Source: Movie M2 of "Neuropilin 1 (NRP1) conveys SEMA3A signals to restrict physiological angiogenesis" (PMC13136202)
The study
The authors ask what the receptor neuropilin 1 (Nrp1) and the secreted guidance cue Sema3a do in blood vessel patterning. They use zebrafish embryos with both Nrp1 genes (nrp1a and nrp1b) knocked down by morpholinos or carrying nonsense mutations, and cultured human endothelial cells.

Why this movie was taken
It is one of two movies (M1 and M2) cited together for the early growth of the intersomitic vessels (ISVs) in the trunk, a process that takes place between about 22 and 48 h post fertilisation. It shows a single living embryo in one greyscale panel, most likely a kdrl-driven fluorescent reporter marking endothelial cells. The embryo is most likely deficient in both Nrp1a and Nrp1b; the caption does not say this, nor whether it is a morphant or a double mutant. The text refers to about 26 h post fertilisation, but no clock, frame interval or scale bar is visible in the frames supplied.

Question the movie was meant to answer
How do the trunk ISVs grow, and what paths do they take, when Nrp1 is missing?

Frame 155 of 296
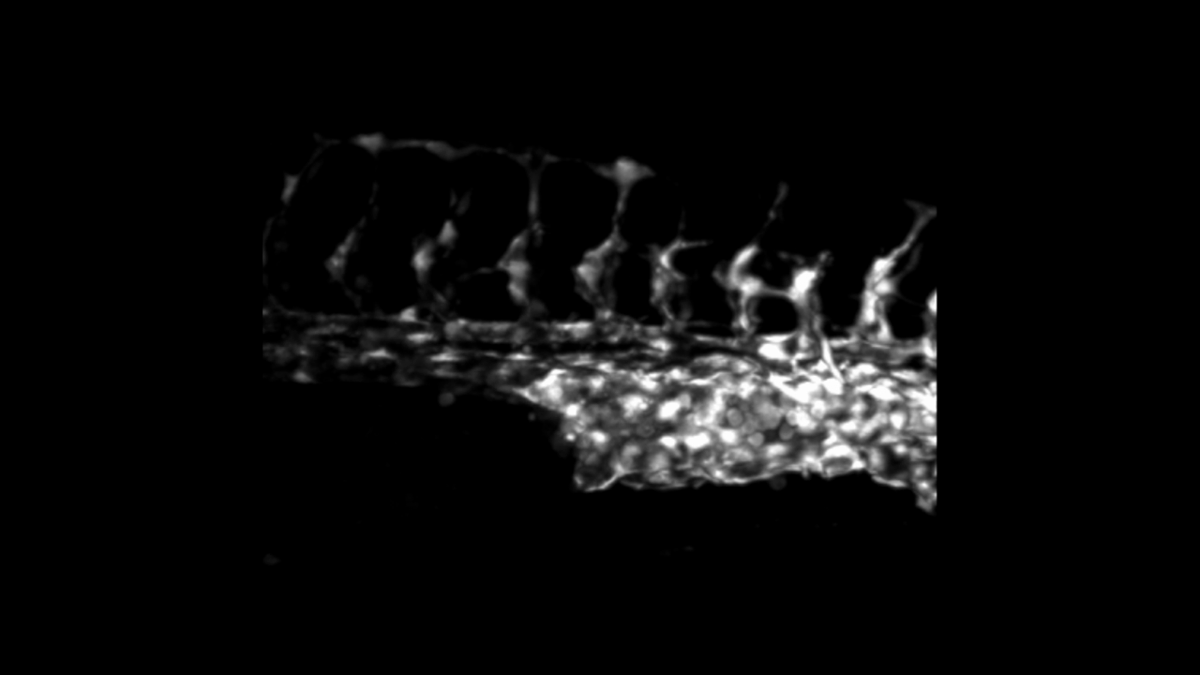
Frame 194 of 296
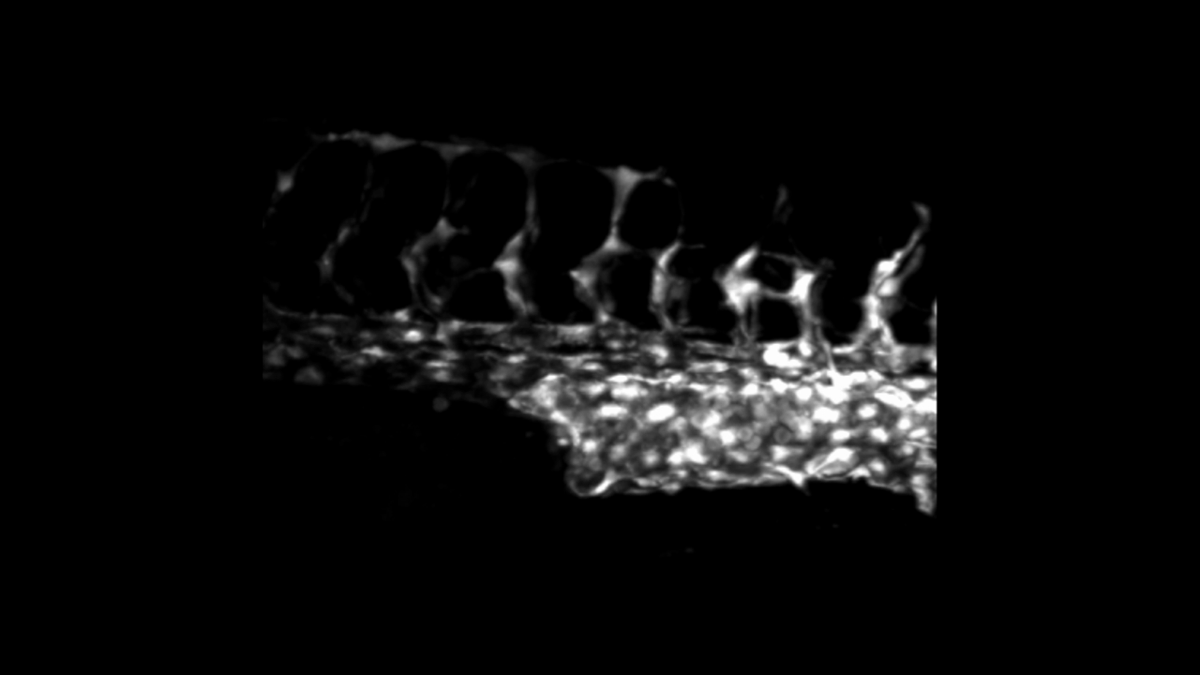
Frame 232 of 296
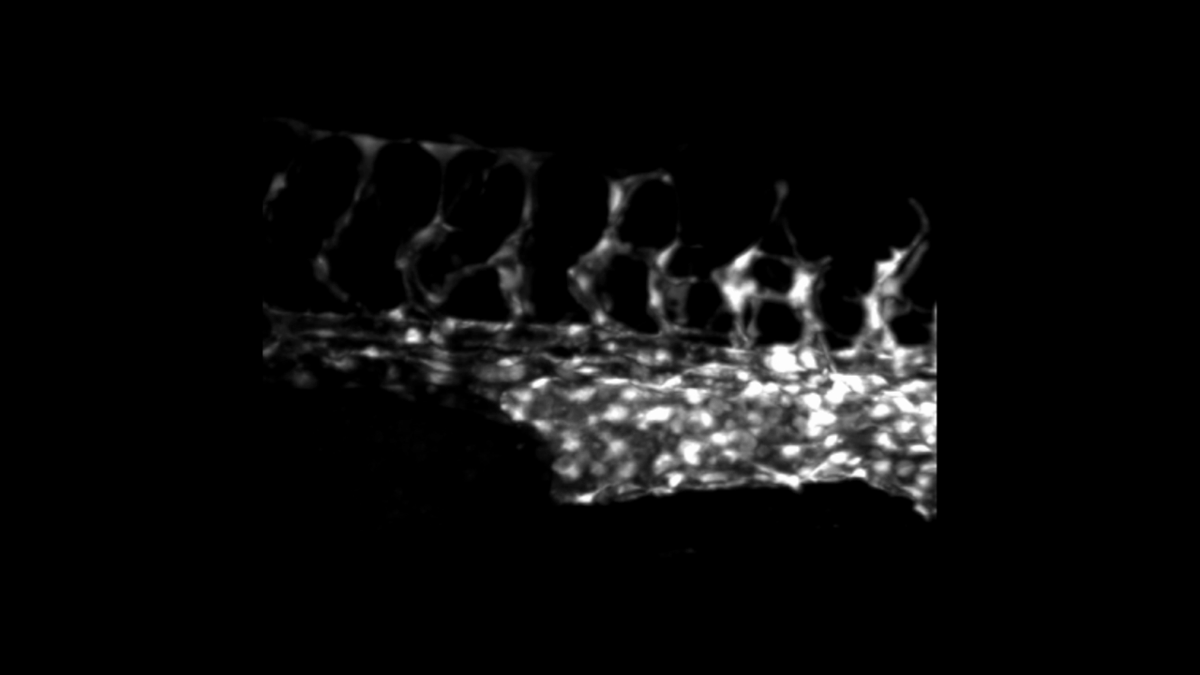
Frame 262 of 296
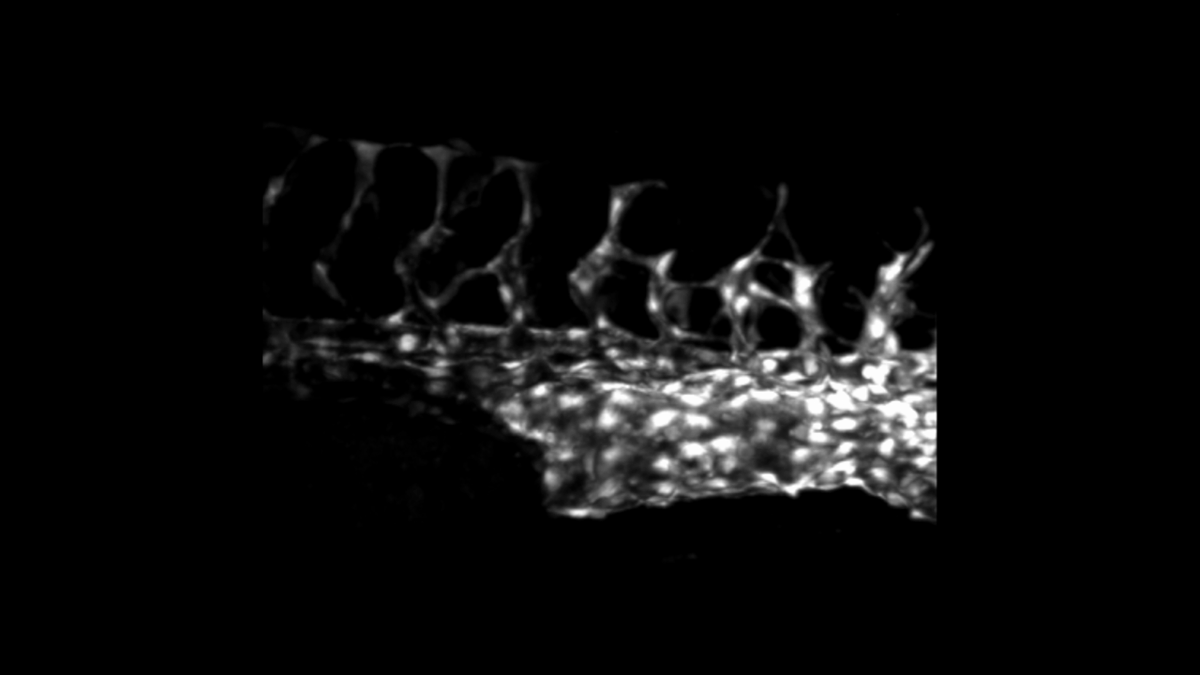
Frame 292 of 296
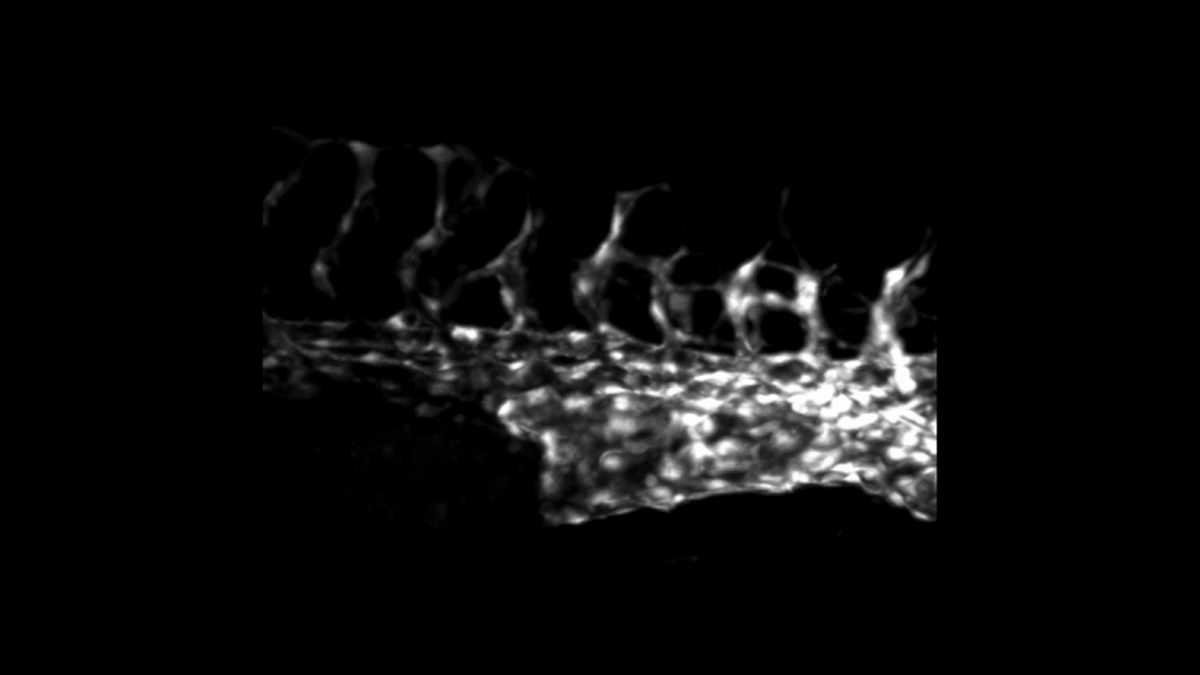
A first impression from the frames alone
Roof links form and are then undone while the joining cell draws back down its stalk. Seen: around frames 142-192 a thread joins the fifth sprout to the forward roof vessel, and its tailward arch nearly closes a ring with the sixth sprout. By about 217 the forward link is no longer detectable. The roof triangle has become a thicker column lower on the stalk, and by about 258-262 the ring is open again. Known: links between neighbouring tip cells are normally consolidated, though with reduced flow they can regress. Inference: anastomosis may start but fail to stabilise, and the ventral shift of cell mass precedes any visible flow, so it need not be migration guided by flow. This separates making a contact from keeping it as two possible roles for Nrp1 signalling.

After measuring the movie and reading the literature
Vessel roof link breaks, then sprout shrinks back
In one zebrafish embryo lacking Nrp1, a thin thread joining a growing trunk vessel to its neighbour along the back came apart and the vessel end shrank back; this is a known kind of failure, and neither the missing gene nor the anaesthetic and blood flow was tested as its cause.

The cause cannot be tested with these movies: there is no junction marker, flow record, wild-type movie or tricaine-free movie. What can be tested is whether the link broke, and in one embryo it did.

Zebrafish intersomitic vessels climb to the back, where neighbouring tips join into a roof vessel, the DLAV. M2 is an nrp1a-/-;nrp1b-/- embryo. A beaded thread, a few grey levels bright, spans sprouts S4 and S5 intermittently: closed at 5 of 15 time points in frames 130-190. The gap then opens from 9 columns at frame 190 to 30 at 198, 44 at 220 and at least 72 by 284. Both broken ends shorten, hard to get from focus alone. Stalk spacing barely changes to frame 250. The arch to S6, never provably closed, goes at frames 250-258. S5's head moves ventrally about 3-6 px beyond drift by frame 228 and 8-17 px by the end; late dimming may contribute.

The other movies do not make this specific to double mutants. In M4, a second double mutant, the roof ends in a hairpin and the next sprout withdraws, but no closed link was measured. M1, nrp1a-/-;nrp1b+/-, loses one caudal link in its last two time points. M3, a double heterozygote, keeps its roof in the nine frames viewed. A measured loss is thus seen in one of two double mutants and one of two others.

The interpretation is partly supported. A thread was made and not kept. That a joining cell drew down its stalk is not shown: M2 has no nuclear label, and in M4 the top nucleus of the one withdrawing sprout stays put while its tip shrinks, about 30 px net of roof drift in noisy readings. That the shift precedes flow cannot be judged. The main rival is low flow: embryos sat overnight in 0.016% tricaine, and svep1-deficient embryos lose formed DLAV links at 0.014%. Misrouting of S6-S8 is another. Double-morphant panels at 2 dpf show apparent roof gaps; a double-mutant panel does not.

The paper shows the end state in Fig 2d and morphant panels without comment; no description was found, with S1 and S3 read by legend only. Touch-then-detach is published for VE-cadherin and regression of formed links for Svep1. What remains new is one instance in an Nrp1 double mutant. Blind counts of roof gaps in double mutants and siblings, with and without tricaine, would decide whether Nrp1 matters.

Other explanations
1. Low flow under tricaine, Nrp1 loss at most sensitising (about 0.35 as main cause; untested here). FOR: 0.016% tricaine overnight from 26 hpf; in svep1-deficient embryos 0.014% or above brings DLAV gaps, 74% by regression of formed links, with 2.6-6% gaps in controls; M1 also loses a link late; the Fig 1g double mutant at 2 dpf has a continuous roof. AGAINST: M3 and most of M1 keep their links under the same general method; Fig 1a and S2c double-morphant panels show apparent roof gaps or hairpins at 2 dpf, though their anaesthetic exposure is not stated and one nrp1b-MO 0.1 pmol panel also looks gapped.
2. Misrouting or stunting (about 0.3, may coexist). FOR: S6-S8 form mid-trunk bridges and do not make a lasting roof. AGAINST: forward neighbour S4 is in place and that link still fails.
3. A filopodial touch, never a junction (about 0.45). FOR: closed at only 5 of 15 time points, a few grey levels bright. AGAINST: it recurs over 15 time points.
4. Focus, clipping, bleaching (about 0.1). FOR: clipped black, dim roof, late fall of S5 brightness. AGAINST: S5 bright when the link parts, both stumps recoil, global intensity rises.
5. Stretch or drift: 0.05 for the gap; drift explains much of the late ventral shift.

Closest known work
Nearest, opened in passages: PMC8977097. svep1 mutants and morphants in tricaine; DLAV gaps mostly arise by regression of existing links; controls have a few gaps. Same: roof links made, then lost, during tricaine imaging. Differs: gene, flow measured, many embryos. It cites Nesmith 2017 (not opened) on Flt1 and retraction of nascent connections.
Also opened in passages: PMC2685470. VE-cadherin morphants touch at the DLAV, then detach and retract (its Fig 7, Movie S8), so making and keeping a contact were already separated. Differs: gene.
Seen as abstracts only: PMC8380458 (rasip1, anastomosis), PMC13723401 (flow and sprout regression).
Source, opened: PMC13136202, shows the end state in panels, no description found.
LEFT AS NEW: only that one such event is visible in an nrp1a/nrp1b double mutant. No paper reporting it was found in 7 searches of the openly licensed literature.

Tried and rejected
Connectivity bottleneck between roof nodes: near 0 late even for S2-S3 and S3-S4, which look continuous, so not used as evidence but reported. Column and row gap counts used instead; they register the M1 roof as closed at many time points. Bleaching and stretch not supported; splicing not seen. Nuclear descent in M4: not seen (1 sprout). Complete S5-S6 ring: not shown. Not testable: flow, junctions, tricaine effect, rate in wild type. Not done: measuring M3 roof, or M4 contact closure.

